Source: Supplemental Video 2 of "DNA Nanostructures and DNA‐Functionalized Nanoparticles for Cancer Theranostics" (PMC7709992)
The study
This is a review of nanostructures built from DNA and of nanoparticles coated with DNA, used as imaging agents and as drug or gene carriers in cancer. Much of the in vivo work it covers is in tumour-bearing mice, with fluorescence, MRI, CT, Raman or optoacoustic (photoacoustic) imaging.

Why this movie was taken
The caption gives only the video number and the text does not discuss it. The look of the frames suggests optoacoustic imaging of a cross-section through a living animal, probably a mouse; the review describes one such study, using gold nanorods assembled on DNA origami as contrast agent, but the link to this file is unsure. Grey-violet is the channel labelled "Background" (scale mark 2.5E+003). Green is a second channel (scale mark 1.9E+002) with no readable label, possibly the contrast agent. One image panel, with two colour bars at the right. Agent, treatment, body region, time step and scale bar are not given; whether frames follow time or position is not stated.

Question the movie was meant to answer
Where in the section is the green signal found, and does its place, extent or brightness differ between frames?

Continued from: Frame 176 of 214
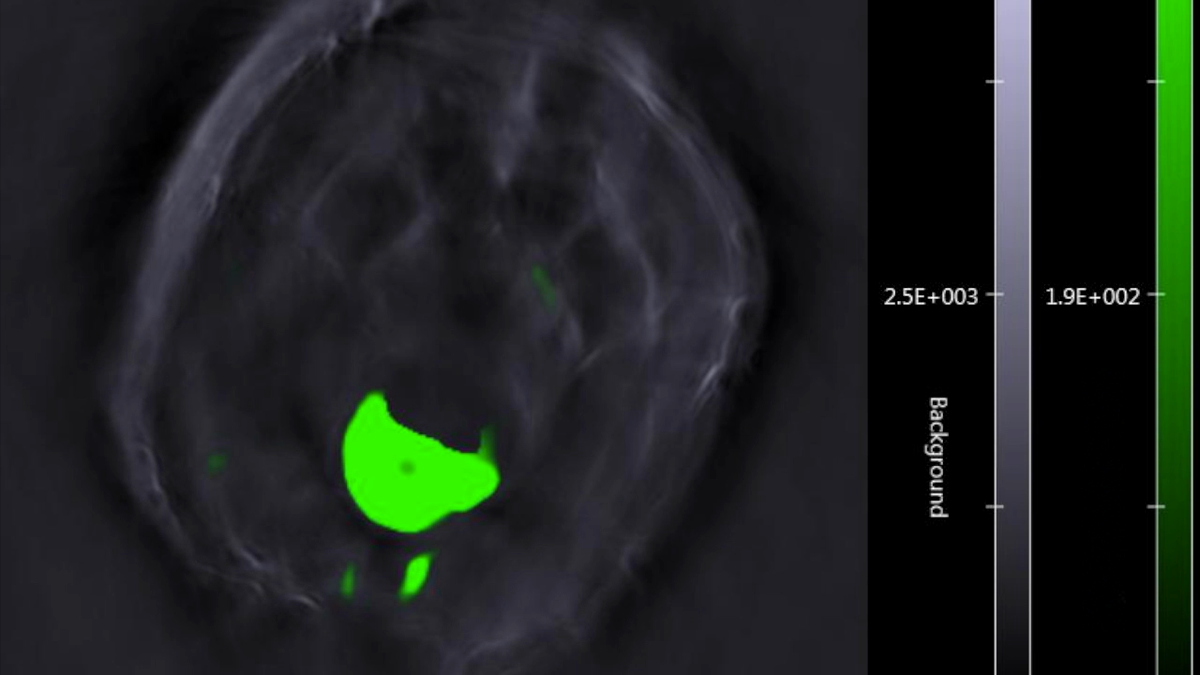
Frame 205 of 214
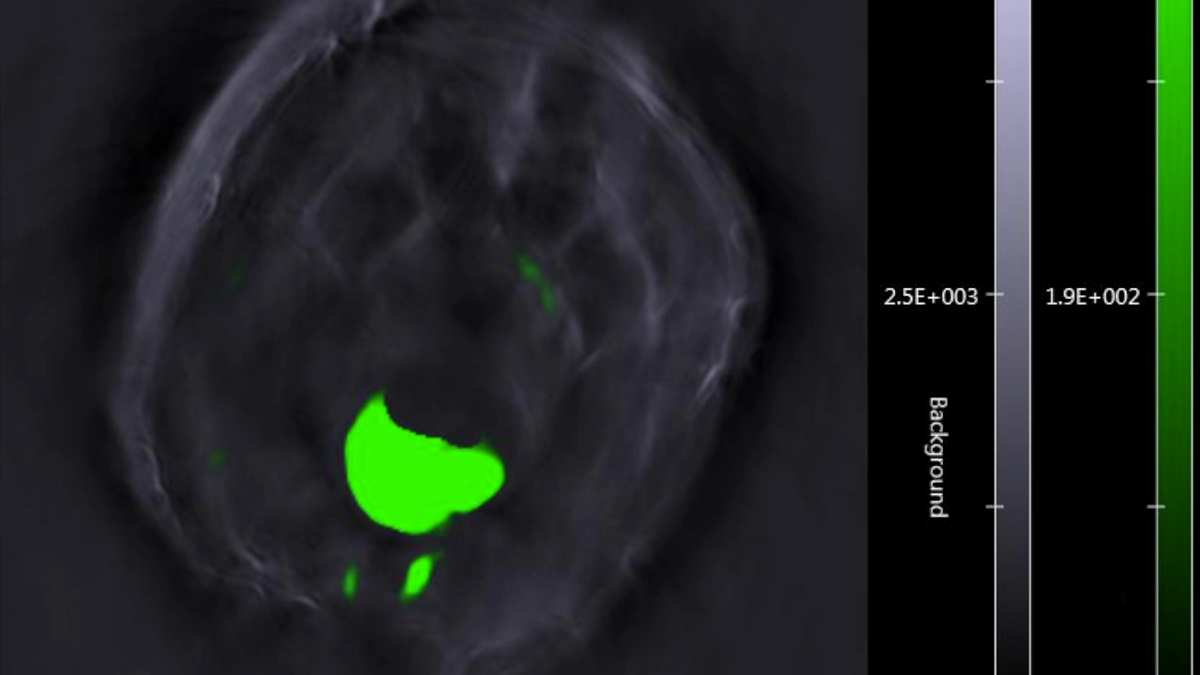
The agent is still evening out within the compartment, and the pool looks more continuous from wall to wall. The lobe against the opposite wall becomes fuller and rounder, the boundary beside it lifts slightly by frame 205, and the old tip shrinks to a faint fringe. The crest narrows a little but does not climb. This supports slow lateral mixing and weakens continued one-sided circulation; a brief bump on the boundary at frame 200 is gone by frame 205, so it is no clear sign of fresh inflow.

The central hole closes by frame 186 and stays closed. Dilution that lets more light reach the pool's centre would explain this, but so would late mixing into an unlabelled pocket, and saturation hides the difference.

The upper-section patch now recurs in the same place throughout, though its shape and brightness vary. A real absorbing structure, perhaps a vessel, is therefore likelier than random noise, but steady uptake is not shown. The pool does not empty, and the streaks beyond the wall do not advance.

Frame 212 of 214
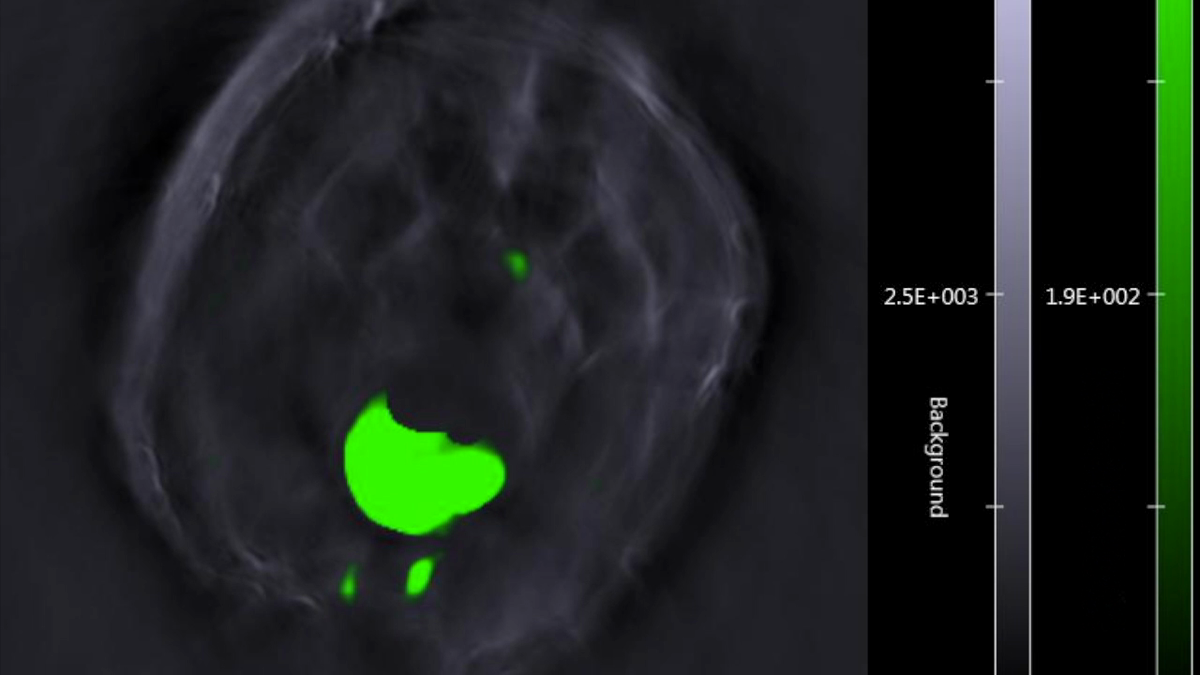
The compartment still holds the agent as the recording nears its end, and the pool is still edging outward rather than emptying. The last two distinct images, at frames 209 and 212, show the largest extent so far, about 4% more than at frame 205 and roughly 60% of the lumen, but so small a step could be measurement flicker. The pool keeps its crest, full opposite lobe and closed centre. A small dim nick appears in its upper boundary only at frame 212 and is no larger than earlier flicker. Retention without emptying still suits a filling bladder, though no voiding or filling of the wall outline is seen to confirm it.

The upper-section patch stays a curved streak through frame 211, then in the final image, at frame 212, is replaced by a compact spot at its upper end, close to where a weak spot lay at frame 1. The Background absorber alongside remains. A real structure, perhaps a blood vessel, may lie there, but signal at this site before the pool formed makes imperfect separation from haemoglobin likelier than steadily accumulated agent. One image cannot show whether the change lasts. The faint flank patch also vanishes at frame 212. The streaks beyond the wall stay in place, so outflow remains unsupported.

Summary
The movie probably shows a light-absorbing agent entering a fluid-filled organ in a living animal's trunk, then mixing slowly. The 214 frames contain 60 distinct images. At frame 1 the second channel holds only weak scattered foci, and a patch in the upper section flares briefly at frame 9. A faint streak appears inside the large dark compartment by frame 19 and becomes a thick column in the next image, at frame 23, while the surrounding anatomy barely changes. The column spreads into a pool along the curved far wall by frame 30 and breaks from a spot near the opposite margin by frame 37. The pool levels out by frame 55, tilts up one wall by frame 94, and keeps spreading slowly, with a central hole that appears at frame 55 and closes by frame 184. Labelled fluid covers about a quarter of the compartment at frame 41, half by frame 121 and roughly 60% by frame 212. It never visibly empties.

A bladder receiving renally cleared agent fits best. In the paper's Supplemental Video 3, whose images change at the same frame numbers, paired crescents placed like kidneys light up at frames 12 to 16, before the column here, and stay bright to the end. Whether both show one animal and run is not stated. In other work the same method showed a renally cleared dye in both kidneys (PMC3266258), and 10 nm DNA tetrahedra were mainly excreted by the kidneys in mice (PMC11223400). Frame numbers are the only times available.

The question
The movie answers partly. The second-channel signal lies mainly inside one deep compartment, and its place and extent differ strongly between frames: nearly absent at frame 1, a column at frame 23, a pool by frame 41, and a broad, retained pool at frames 94, 148 and 212. Two streaks persist beyond the wall without advancing, and the flank patches come and go, so neither shows spread into tissue. The upper-section patch recurs from frame 169, but signal was there before the pool formed.

The stable anatomy favours change over time rather than position. The pool saturates the display, so concentration changes within it cannot be judged. The organ, agent and route are not confirmed, no tumour can be recognised, and tumour uptake is not tested.

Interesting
First, the column lasts only a few images, but the pool keeps growing after it has gone. The spot that fed it stays near one margin, as an inlet would. Later inflow outside this plane is plausible, because the probable kidneys in the companion movie stay bright, but spreading of one early dose would also fit. I am fairly confident of renal delivery and unsure whether it is pulsed. Volumetric imaging of kidneys, ureters and bladder after intravenous dosing, with a time stamp, would separate these.

Second, the labelled fluid stays layered, then tilts. Denser fluid in a weakly stirred lumen is plausible, though wall movement or slow currents could contribute. I am moderately confident in slow mixing and unsure of the cause. Turning the animal, or matching the agent's density to urine, would test gravity.

Third, two streaks beyond the wall appear with the pool at frame 26, then stay fixed apart from fluctuations. They could be vessels or an outflow path, but reconstruction artefact is likelier. Imaging a phantom with a similar absorber, raw multiwavelength spectra, and anatomical imaging or histology would distinguish these.

